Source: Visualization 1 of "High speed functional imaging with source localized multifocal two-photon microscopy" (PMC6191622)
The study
The authors build a two-photon microscope that scans a row of laser beamlets through mouse brain tissue and images the fluorescence on a camera. Tissue scatters the emitted light, so they record one 'streak' image per scan line and process it by Richardson-Lucy deconvolution, intended to reassign scattered photons to their origin (source localization).

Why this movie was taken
To illustrate the scanning and the assembly of one image from its streak images. The sample is the apical dendrite of a cortical layer 2/3 pyramidal cell labeled with membrane-targeted GFP (shown in gray; brighter means more fluorescence). Two stacked panels show the same field: by the Fig. 3(d) legend, top is source localized and bottom is not. The panels carry no labels. The legend gives 12 lines per frame; the file has 10 frames. Frame timing is not stated, and no scale bar is visible in the frames supplied. The movie shows scan steps, not cell behavior.

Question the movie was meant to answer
How is the image assembled from the scan lines, and how do the processed and unprocessed versions compare?

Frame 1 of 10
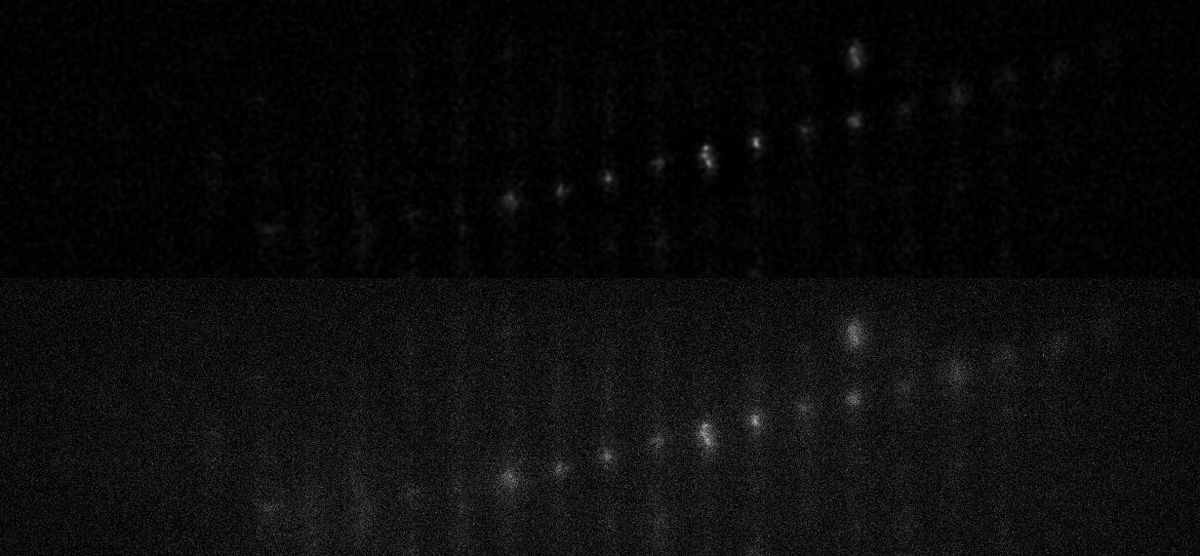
The apical dendrite carries synaptic input from the upper cortical layers toward the soma of its layer 2/3 pyramidal cell, and much of its excitatory input normally arrives on spines. Membrane-targeted GFP marks the plasma membrane of the shaft and any spines, so brightness here reports labeled membrane in the excitation volume, not voltage, calcium or synaptic activity. Two-photon beamlets excite GFP only near their foci, but surrounding membranes and other tissue scatter the emitted light on its way to the camera. The experiment asks how well that light can be reassigned to its source as successive lines build the image.

At this first step, the dendrite is sampled only where the evenly spaced beamlet paths cross it, appearing as an oblique row of separate spots; the gaps are unsampled membrane, not breaks in the neurite. Spot brightness varies, probably with the amount of membrane in focus and its depth. One path also meets a bright structure well off the row, perhaps a spine, branch or neighboring neurite, which this line alone cannot resolve. The same crossings appear in both panels, but the source-localized version has a darker surround and more compact spots, consistent with less scattered light assigned to unlabeled tissue.

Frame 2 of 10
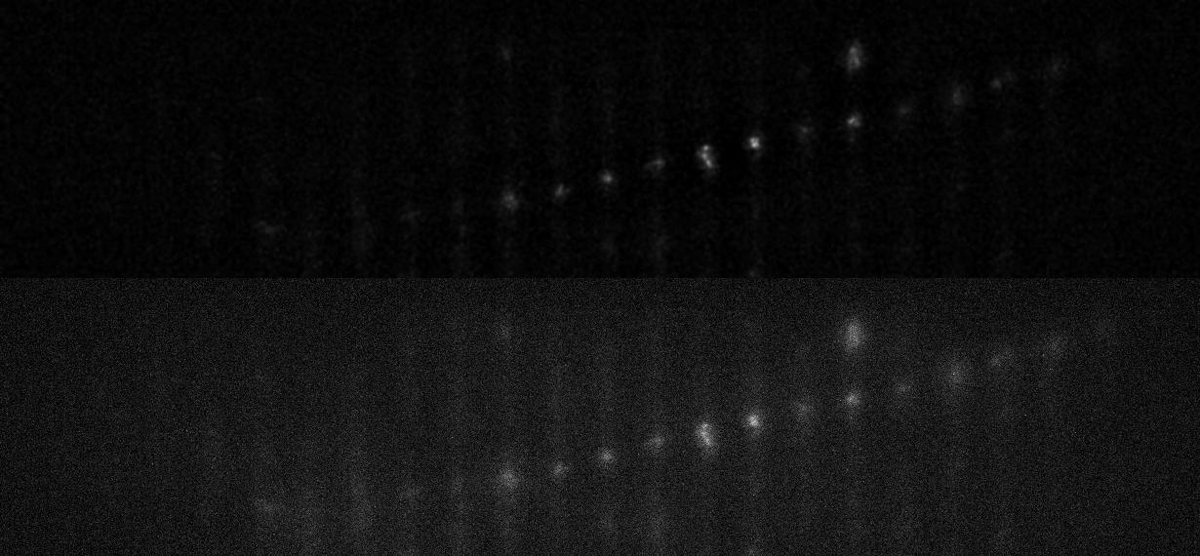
The dendrite itself shows no visible change: the beamlets have stepped a short way along it, and membrane right beside the first crossings is now being sampled. Most spots stay in place but broaden slightly to one side, and a few brighten, including one near the middle of the row and the one nearest the bright off-row structure. The earlier spots are retained without a general gain, which fits keeping the brightest value at each point rather than summing the lines; where a spot brightens, the new positions probably meet more GFP-labeled membrane than the first did.

The off-row structure also gains signal on the same side as the shaft crossings, in its lower part, so its membrane extends into the next scan position. It still cannot be told apart as spine, branch or another neurite. A faint second off-row signal becomes clear in both panels, perhaps another labeled process just entering the sampled lines.

The unprocessed surround rises by roughly 40 percent, less than the doubling that summing two similar lines would give. Scattered light, camera background and the selection of brighter noise could all contribute, while the source-localized surround stays dark.

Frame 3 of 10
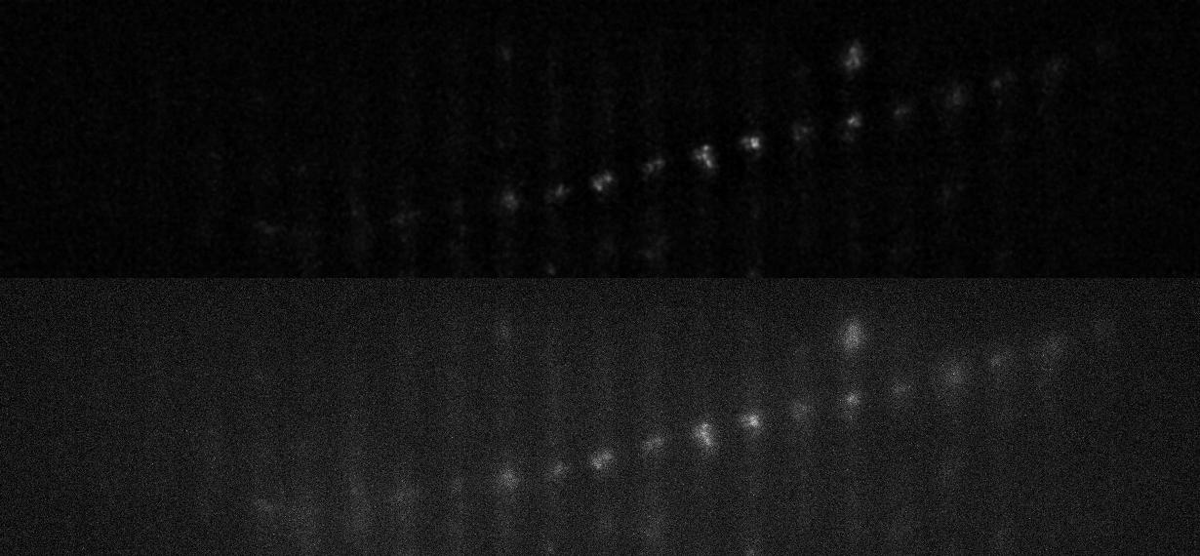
The dendrite is still being filled in, not changing: a third set of beamlet positions appears to add membrane on the same side of each crossing as before. The clearest gain is one crossing a little below the middle of the row, toward the dendrite's fainter lower end, which widens into a two-lobed patch. The new line probably met as much in-focus membrane there as the first, perhaps a thicker stretch of shaft or a spine base, but these few lines cannot say which.

The bright off-row structure widens too: its lower part gains a second arm on the side the scan is moving toward, giving a forked outline after source localization. Its membrane therefore spans several scan positions, and it is more than a point-like object. Without processing the same widening appears only as a broader patch, so the fork itself is less certain than the added width.

Faint new patches appear below the dendrite, perhaps other labeled processes. They are easier to pick out in the source-localized panel, where the surround stays darker, although faint vertical bands remain in both, so some background survives the processing.

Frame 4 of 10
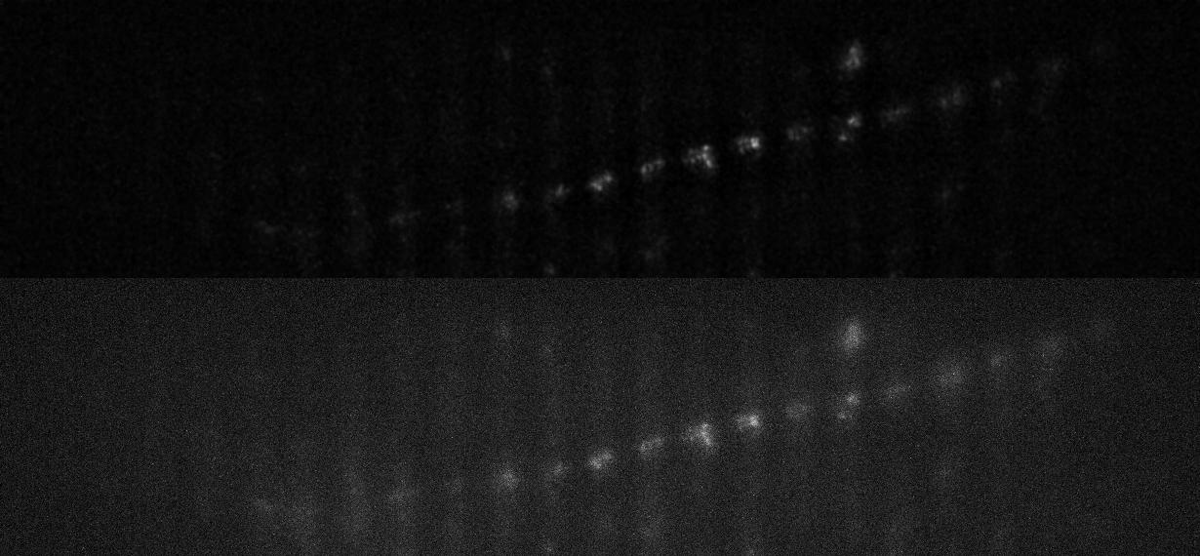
The dendrite's shaft is becoming more continuous as a fourth set of beamlet positions samples membrane next to the earlier lines. Most crossings lengthen to the same side as before and begin to read as short dashes along the shaft, although unsampled gaps remain between them.

The crossing nearest the bright off-row structure gains a second spot, set too far to the side to be explained by the shaft's slope alone. It is probably labeled membrane at the shaft's lower edge or the base of a spine; a membrane marker can show opposite edges of a neurite separately, but more lines are needed to decide.

The off-row structure, which widened on this side over the previous two steps, now gains almost nothing, so most of its in-focus membrane probably ends here. Its other side has not yet been sampled. No visible link joins it to the shaft.

The new spot appears in both panels, so processing did not create it. Source localization separates it more cleanly from its neighbor, where scattered light leaves a haze in the unprocessed version.

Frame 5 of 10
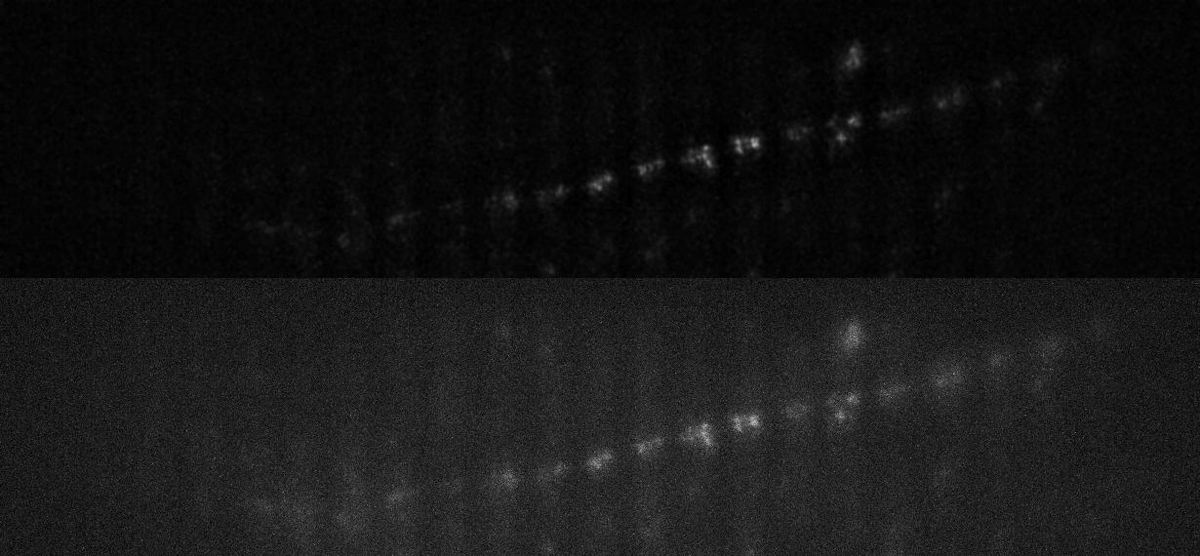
The dendrite's shaft gains another strip of sampled membrane, with no sign that the neurite itself changed. Just past the middle of the row, one crossing becomes a pair of bright spots side by side, so the fifth set of beamlet positions probably met a second membrane-rich patch a short way along the shaft.

Below the off-row structure, the lower spot brightens and a fainter patch appears above it, on the shaft's expected path. Labeled membrane therefore lies both on that path and to one side of it. This fits either two edges of the shaft or a spine base beside it; the spacing is close to the height of neighboring crossings, so two edges remain plausible. The off-row structure gains no width and still has no visible link to the shaft.

Near the upper end of the dendrite, a faint patch emerges below the shaft, possibly a spine or another process. It stands out better after source localization, as scattered light and camera background veil it in the unprocessed panel.

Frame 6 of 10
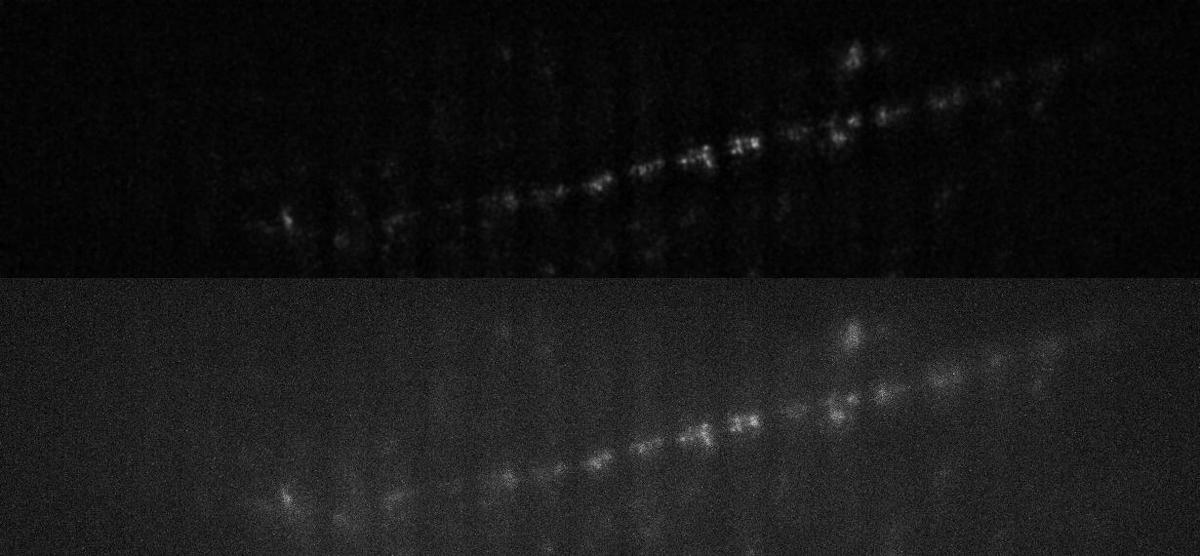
The scan now reaches labeled membrane near the faint lower end of the dendrite, where a compact bright spot appears in both panels with at most a faint trace at the previous step. This sudden gain fits a small, membrane-rich structure entering the sampled lines. It lies near the shaft's projected path but is elongated across it, so it could be a spine, a varicosity or a crossing neurite. The remaining crossings mostly lengthen, the clearest gains being in the shaft below and just beyond the off-row structure.

A faint patch also appears beside the off-row structure, on the side away from the scan's advance, where the neighboring beamlet is now closing the gap. The structure may extend toward this patch, or the patch may be separate; the membrane between them has not yet been sampled.

Both new signals are also present without processing, but the faint patch nearly dissolves into haze there, while source localization keeps it distinct.

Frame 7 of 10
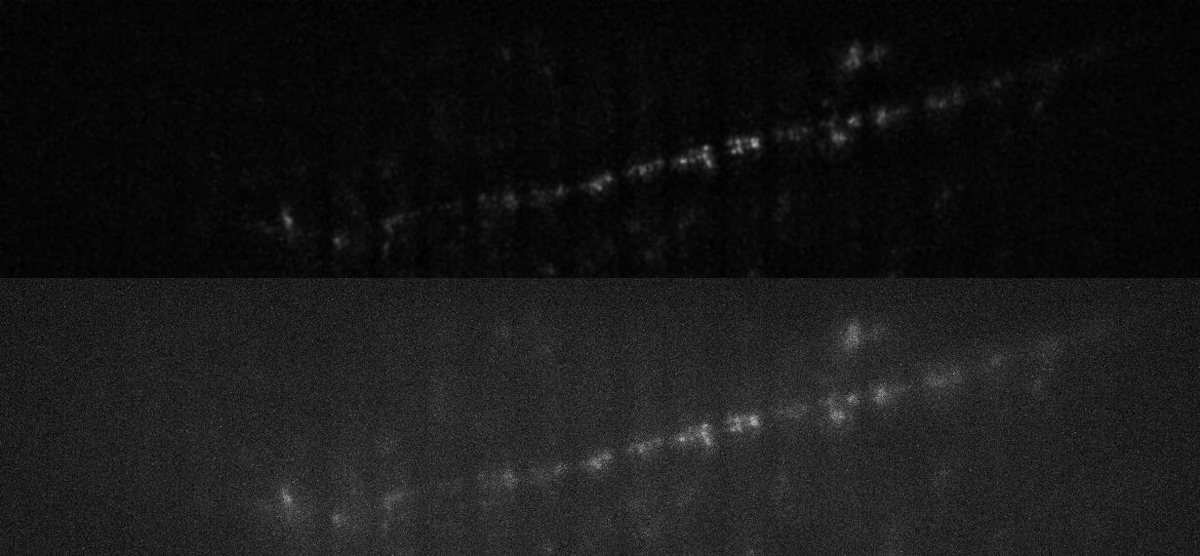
The dendrite's membrane is now sampled along most of its middle length. The seventh set of beamlet positions lengthens several dashes, and the dim crossing just below the two-edged region now reaches further toward the lower end. The shaft between the brightest patches is therefore labeled but weaker, probably with less membrane in focus. Across the shaft from the compact lower spot, a weak spot first appears on the opposite side in both panels, perhaps a spine or a passing process.

The faint patch beside the off-row structure brightens and widens toward it, leaving only a narrow gap. The two may be a short stretch of another neurite or adjacent membrane-rich objects. No link to the shaft is visible.

Near the lower end, a faint patch gains a compact bright spot, and a neighboring crossing extends below the shaft's line, perhaps a spine or passing process. The elongated spot that appeared last step gains little, so it is probably small along the scan direction. Source localization separates these details; without it, haze partly bridges them.

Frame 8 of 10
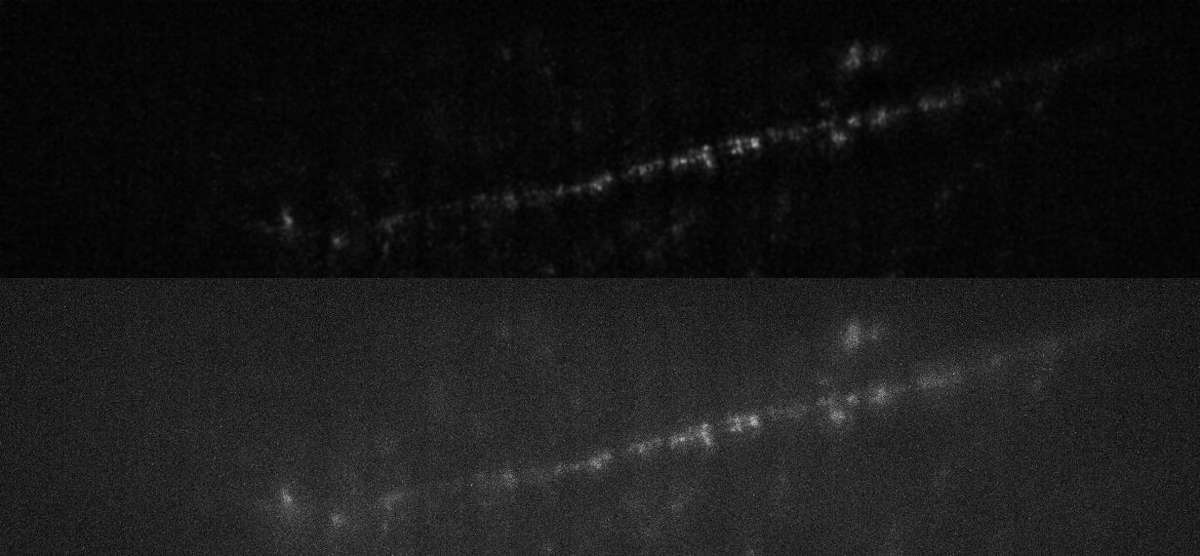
The dendrite's shaft now reads as a nearly unbroken process through its lower-middle length, because the eighth set of beamlet positions fills much of the membrane between earlier dashes. The dim stretch above the brightest patches also extends toward the lower end, which supports weak labeling or less in-focus membrane there rather than a break. Dark gaps still flank the brightest patches, where sampling is incomplete.

Below the off-row structure, a faint shaft path now runs above the bright lower spot, and the weak spot on the shaft's opposite side, first met one step earlier, grows clearer. This weakens my two-edges reading: the lower spot is more likely a spine or another small process beside the shaft, though a neck is not resolved. The off-row structure and its neighbor remain separated by a narrow gap.

A faint patch below mid-shaft also brightens, probably another labeled process. Source localization keeps it distinct, whereas scattered light and background make it hard to see without processing.

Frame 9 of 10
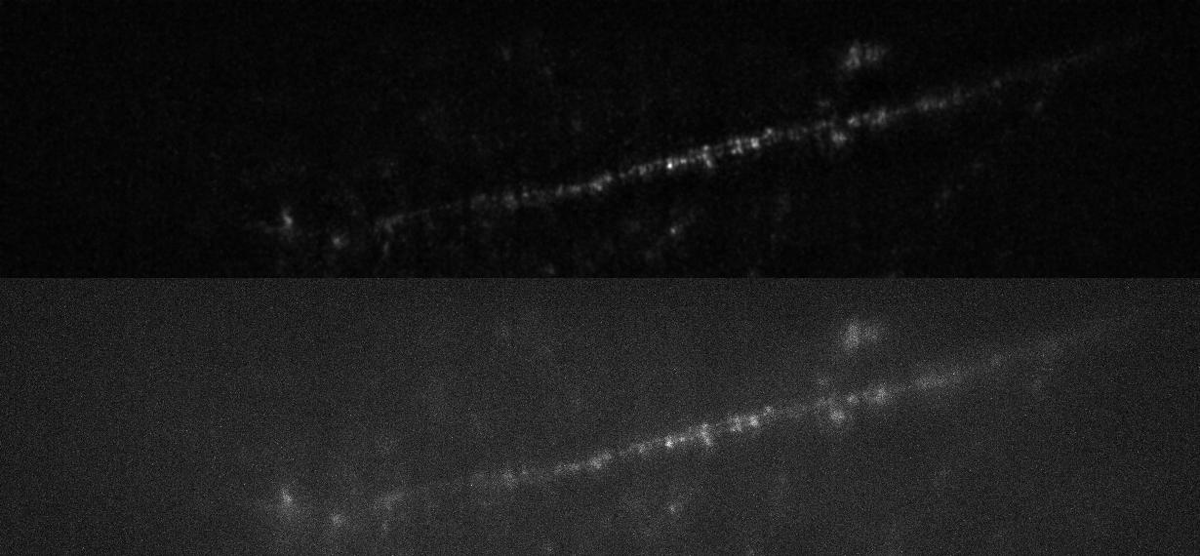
The dendrite's shaft now reads as one nearly continuous process, because the ninth set of beamlet positions fills the dark gaps flanking its brightest patches. Those gaps were therefore unsampled membrane. The new strips are uneven: one contains a compact bright spot on the shaft, and another adds a spot at the shaft's upper edge just beyond the brightest pair. These fit small membrane-rich features such as spines or local thickenings, but no neck is resolved.

The off-row structure and its neighbor now nearly merge, with weaker signal between them. This favors a short stretch of one labeled process, or closely packed objects, over two well-separated structures; no link to the shaft is visible.

Below mid-shaft, the faint patch gains a compact core in both panels, so processing did not create it. Source localization also shows a dim oblique trail around this core, probably a passing neurite, which is mostly lost in the unprocessed background.

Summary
The apical dendrite carries synaptic input toward its layer 2/3 soma. Membrane-targeted GFP shows where its membrane meets the two-photon beamlets, not its activity. No frame times are given, so frame numbers mark scan progress, not physiological time. In frame 1 the dendrite is sampled as an oblique row of separate spots. By frames 3–5 new strips beside the earlier ones turn these into short dashes. In frames 6–7 membrane near the dim lower end and the weaker middle stretches is sampled, and in frames 8–9 most remaining gaps fill, giving a nearly continuous shaft; frame 10 fills a little more. The early gaps were therefore unsampled membrane, not breaks. Brightness stays uneven along the shaft, probably reflecting membrane amount, focus depth and small features such as spines. The bright off-row structure widens on one side in frames 2–3, and a patch on its other side fills in toward it in frames 6–10. Nothing indicates that the dendrite itself moved or changed. My notes end at frame 9.

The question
The movie answers most of it. Evenly spaced beamlets sample the dendrite in parallel, then step sideways together toward its faint lower end, and each new strip joins those retained, turning spots into dashes into a shaft (frames 1, 3, 5, 7, 9). Scanned spots hold their brightness while the background climbs quickly and then levels off, so the lines appear to be merged by keeping the brightest value at each point rather than by summing. Each step is about one twelfth of the beamlet spacing, matching the legend's 12 lines; the 10 frames probably show ten of these, with two strips left out.

Both panels contain the same main structures. The source-localized dendrite has a darker surround and, in frame 1, spots roughly 15–35% narrower across the beamlet row. At frame 9 its shaft is typically about five times as bright as its surround, against about 1.6 times without processing. The unprocessed haze veils faint processes, but part of its rise probably comes from keeping the brightest noise, not from scatter alone. Faint surviving bands show that removal is incomplete. Richardson-Lucy processing can also amplify noise as it iterates (PMC11751374). Without a reference image or separate brightness scales, true gains in resolution or accuracy cannot be judged.

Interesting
The shaft is beaded in frames 9–10, with bright spots at matching positions in both panels. These could be spines seen end-on, local thickenings or uneven membrane labeling. I am fairly sure the unevenness is not created by processing, though processing sharpens it, and unsure of its cause. Fine z-stacks with a cytosolic fill would separate membrane amount from volume.

A compact spot sits beside the shaft below the off-row structure (from frame 4), with a weaker one on the opposite side from frame 7. These may be spines, which carry most excitatory input in the central nervous system but have necks only 50–400 nm thick (PMC4255500), so failing to resolve a neck does not rule them out; my confidence is moderate to low. Super-resolution imaging with a postsynaptic marker such as PSD-95 would test this.

The off-row structure and the oblique trail below mid-shaft (frame 9) may belong to other labeled neurites, or to branches of this cell. Confidence is moderate for the trail and low for the off-row structure. Tracing through a larger volume, or sparse single-cell labeling, would establish their origin.

